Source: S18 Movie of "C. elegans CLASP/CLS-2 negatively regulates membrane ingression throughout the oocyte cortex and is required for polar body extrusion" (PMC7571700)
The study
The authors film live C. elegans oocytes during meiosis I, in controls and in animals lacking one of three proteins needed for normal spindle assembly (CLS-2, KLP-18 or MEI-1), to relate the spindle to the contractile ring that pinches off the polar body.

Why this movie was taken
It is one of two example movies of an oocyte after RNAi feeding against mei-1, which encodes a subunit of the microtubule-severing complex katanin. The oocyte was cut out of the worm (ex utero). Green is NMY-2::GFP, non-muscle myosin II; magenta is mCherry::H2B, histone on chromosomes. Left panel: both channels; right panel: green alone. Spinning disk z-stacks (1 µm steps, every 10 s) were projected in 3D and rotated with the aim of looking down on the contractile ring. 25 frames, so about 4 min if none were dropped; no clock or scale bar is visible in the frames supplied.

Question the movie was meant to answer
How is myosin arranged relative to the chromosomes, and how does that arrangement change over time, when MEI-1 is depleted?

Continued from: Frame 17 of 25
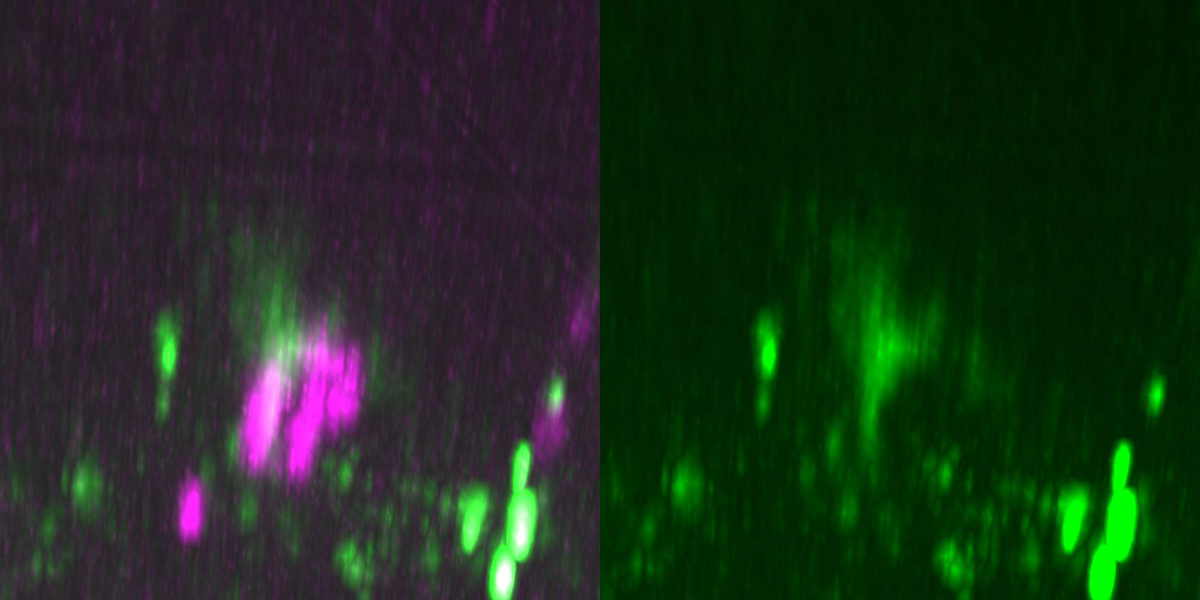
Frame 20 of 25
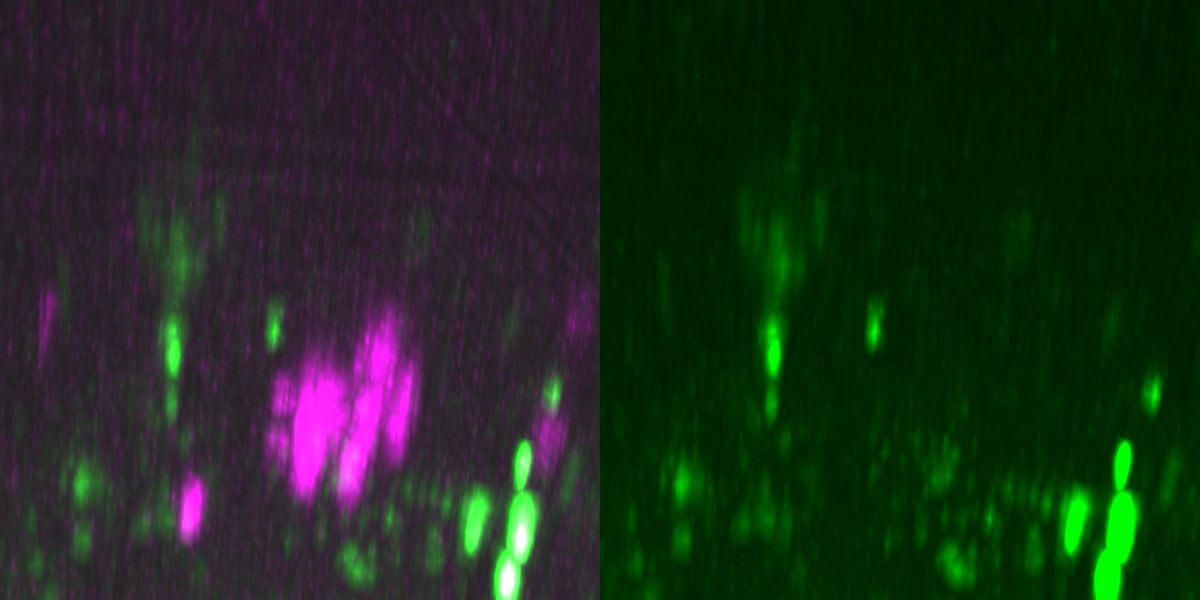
The ring remnant is coming apart in two directions, so the ring is probably reopening rather than finishing closure. NMY-2 first slid off the chromosomes while still abutting them, then within about 10 s a clear gap opened. The larger remnant kept moving away, spreading into faint haze, while a weaker patch that had budded from it receded on the opposite side; their separation more than doubled in 30 s. Granules and the outlying histone body stayed put, so simple drift is unlikely. Tension has probably been released, letting the cortex recoil, though rotation or movement in depth could contribute. Another mei-1 oocyte of this study shows a similar sequence, its collapsed myosin splitting into foci that leave the chromosomes, whereas controls keep a single focus between two chromosome sets.

The cluster began to expand as soon as the myosin left, spreading by about a third into several unequal, roughly parallel masses, as expected if the ring had been squeezing it, although turning would look similar. Both sides of the earlier cleft moved together, and no myosin lies between them, which argues against the ring having partitioned the chromosomes. Without a membrane marker, regression of the furrow is an inference.

A compact NMY-2 spot now visible above the cluster may be ring debris or an uncovered granule.

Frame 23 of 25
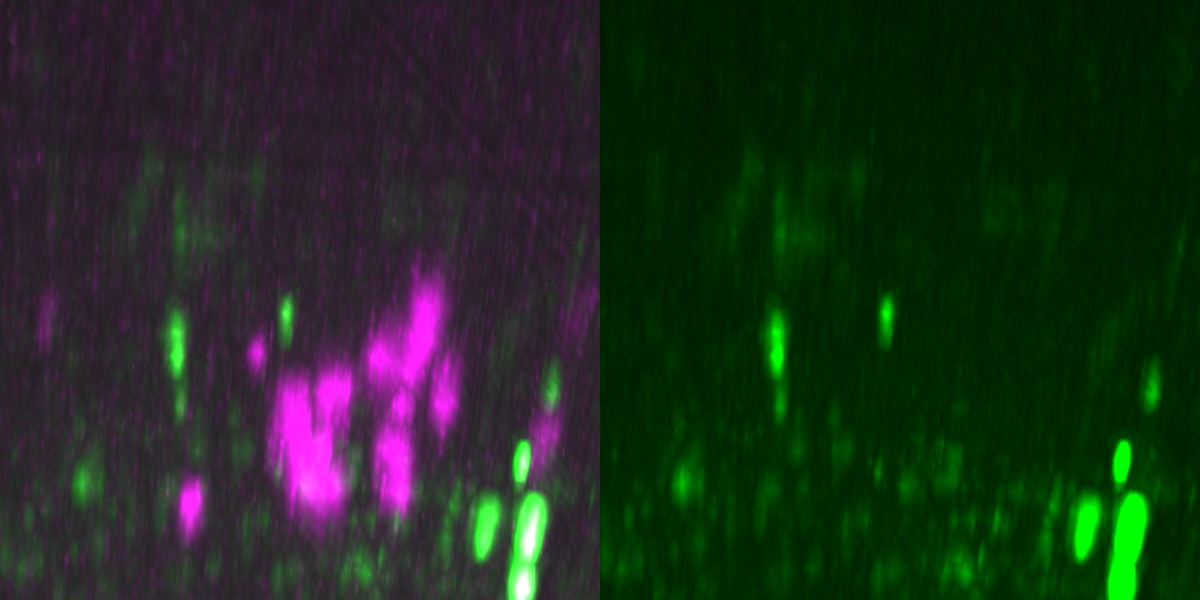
The chromosomes are coming apart with no contractile ring acting between them. The earlier cleft became a clear gap within about 20 s and then widened, dividing the cluster into two unequal groups. Both groups are also breaking up: one is notched, the other has resolved into several bodies at different angles. The whole array is roughly a quarter wider, while nearby granules moved only slightly. The spreading continues the expansion that began when the myosin let go, so relief from compression probably contributes; microtubules pushing within a disorganised spindle could add to it, and rotation could exaggerate the gap. This looks more like scattering than ordered two-way segregation.

No NMY-2 band follows the gap, so late ring constriction is unlikely to be driving it. The myosin remnants on both sides kept spreading and dimming, consistent with continued disassembly. The compact NMY-2 spot persisted, favouring a granule over ring debris. A small histone body brightened beside it, probably entering view, since I cannot trace it detaching from the cluster.

Polar body extrusion has probably failed. In two other mei-1 oocytes of this study with a marked membrane, a deep furrow formed around or beside the chromosomes, then flattened, and the visible chromosomes ended up scattered inside the oocyte. The membrane cannot be seen here.

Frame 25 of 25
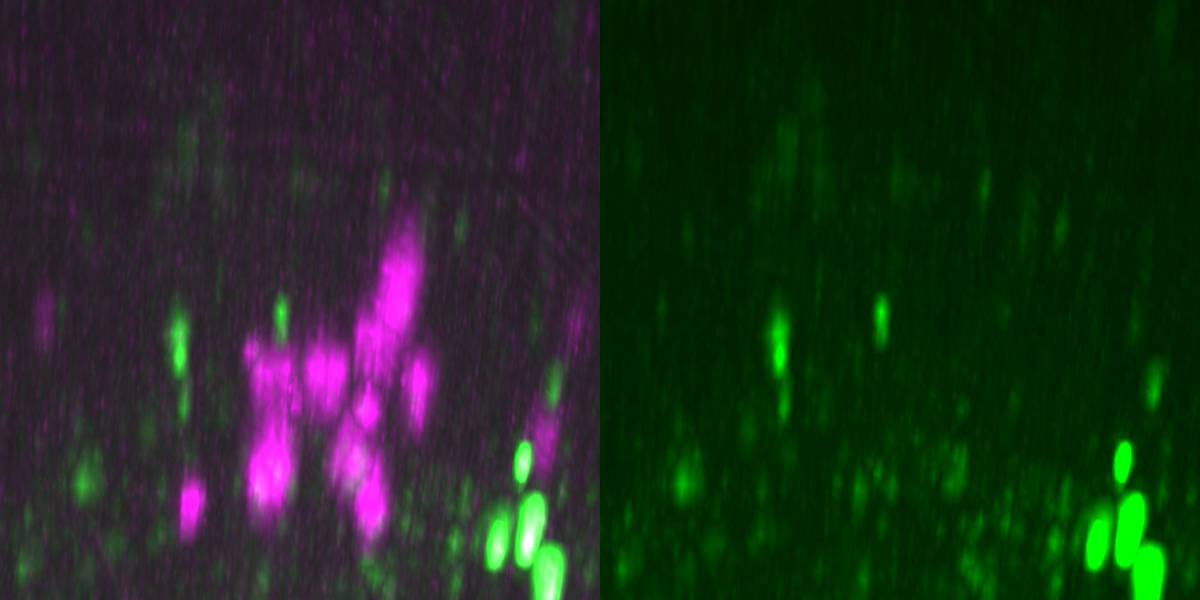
The chromosomes are still scattering, and this now looks even less like two-way segregation. The array lengthened by roughly a quarter while its width hardly changed, with the longest body sliding outward at one end and the lowest bodies moving the other way. Granules are smeared along this same direction, so part of the lengthening is probably spread in depth. The notched group broke into at least three bodies, and one now sits in the earlier gap, so my two unequal groups were a passing arrangement rather than a partition. The lower body of the other group also split in two. Chromosomes are probably drifting apart within a pole-less spindle that no longer holds them together, though a turning array could reveal separate bodies too; nothing here reports whether cohesion between them was lost.

The array also shifted as a unit toward the small outlying histone body, almost touching it, while granules there stayed nearly fixed.

The NMY-2 remnant has faded almost to background and no new ring has formed. In this oocyte, myosin assembled, constricted unevenly over the chromosomes, came apart and dispersed, with no chromosome set visibly pinched off.

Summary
In oocyte meiosis, cortical actomyosin forms a ring near the chromosomes and pinches one set into a polar body. Without MEI-1, katanin cannot sever microtubules, and other work shows pole-less spindles (PMC9632809). Cortical myosin assembly nonetheless proceeded here. At 0 s (times assume 10 s per frame), NMY-2 was a broken arc beside one chromosome cluster. It condensed into a thick U whose opening narrowed from about 30 s, by a tenth per frame at first and by up to a quarter around 80 s, reaching a slit by 120 s, consistent with motor-driven constriction. Closure was lopsided, and the basal side stayed weak. NMY-2 around the chromosomes peaked near 100 s, then fell; by 160 s only a dimming focus remained. By 190 s this had split into two remnants moving apart, so the ring probably reopened. The chromosomes, released, expanded and scattered by 240 s, with no new ring and no visible ordered segregation.

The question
The movie answers in large part. NMY-2 first lies around the chromosomes as an open arc (frames 1 to 6), with the cluster close to the basal myosin rather than centred. It then tightens into an uneven ring overlapping the chromosomes (frames 7 to 13; clearest in 11), collapses to a focus beside them (15 to 17), splits and recedes (17 to 20) and disperses (25). MEI-1 depletion therefore did not prevent ring assembly or substantial constriction in this oocyte. In two control oocytes filmed the same way, the ring closes and leaves a bright focus between two chromosome sets; here the focus fades and no two sets form. The other mei-1 myosin movie also ends with foci leaving the chromosomes, and both mei-1 membrane movies show a furrow that forms and then flattens. Failed extrusion is thus the likely outcome here, but depth is ambiguous and no membrane is marked, so it is not proven.

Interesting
1. One histone body projected beyond the basal myosin, came apart from the cluster by frame 8 and stayed there as the cluster moved away with the ring. A single chromosome may have been left behind. I am fairly confident that it separated, but not of its side. A membrane marker with unprojected stacks would tell.

2. The ring constricted while its basal myosin was nearly absent, where chromosomes overlapped it. Actin or anillin may carry tension there, or chromosomes may hinder myosin assembly. The gap is fairly clear, though projection could exaggerate it; the causes are guesses. Imaging actin or anillin with NMY-2, and laser-cutting the weak segment, would test this.

3. The cluster began to expand when myosin left it (frames 18 to 20) and roughly doubled its visible area by frame 25. Relief from squeezing by the ring or microtubule pushing could explain this. A ring closing without a gap between two chromosome sets may be unable to stabilise. I am fairly sure of the timing, less so of the extent, since rotation contributes. A tubulin marker and acute myosin inactivation would separate these explanations.

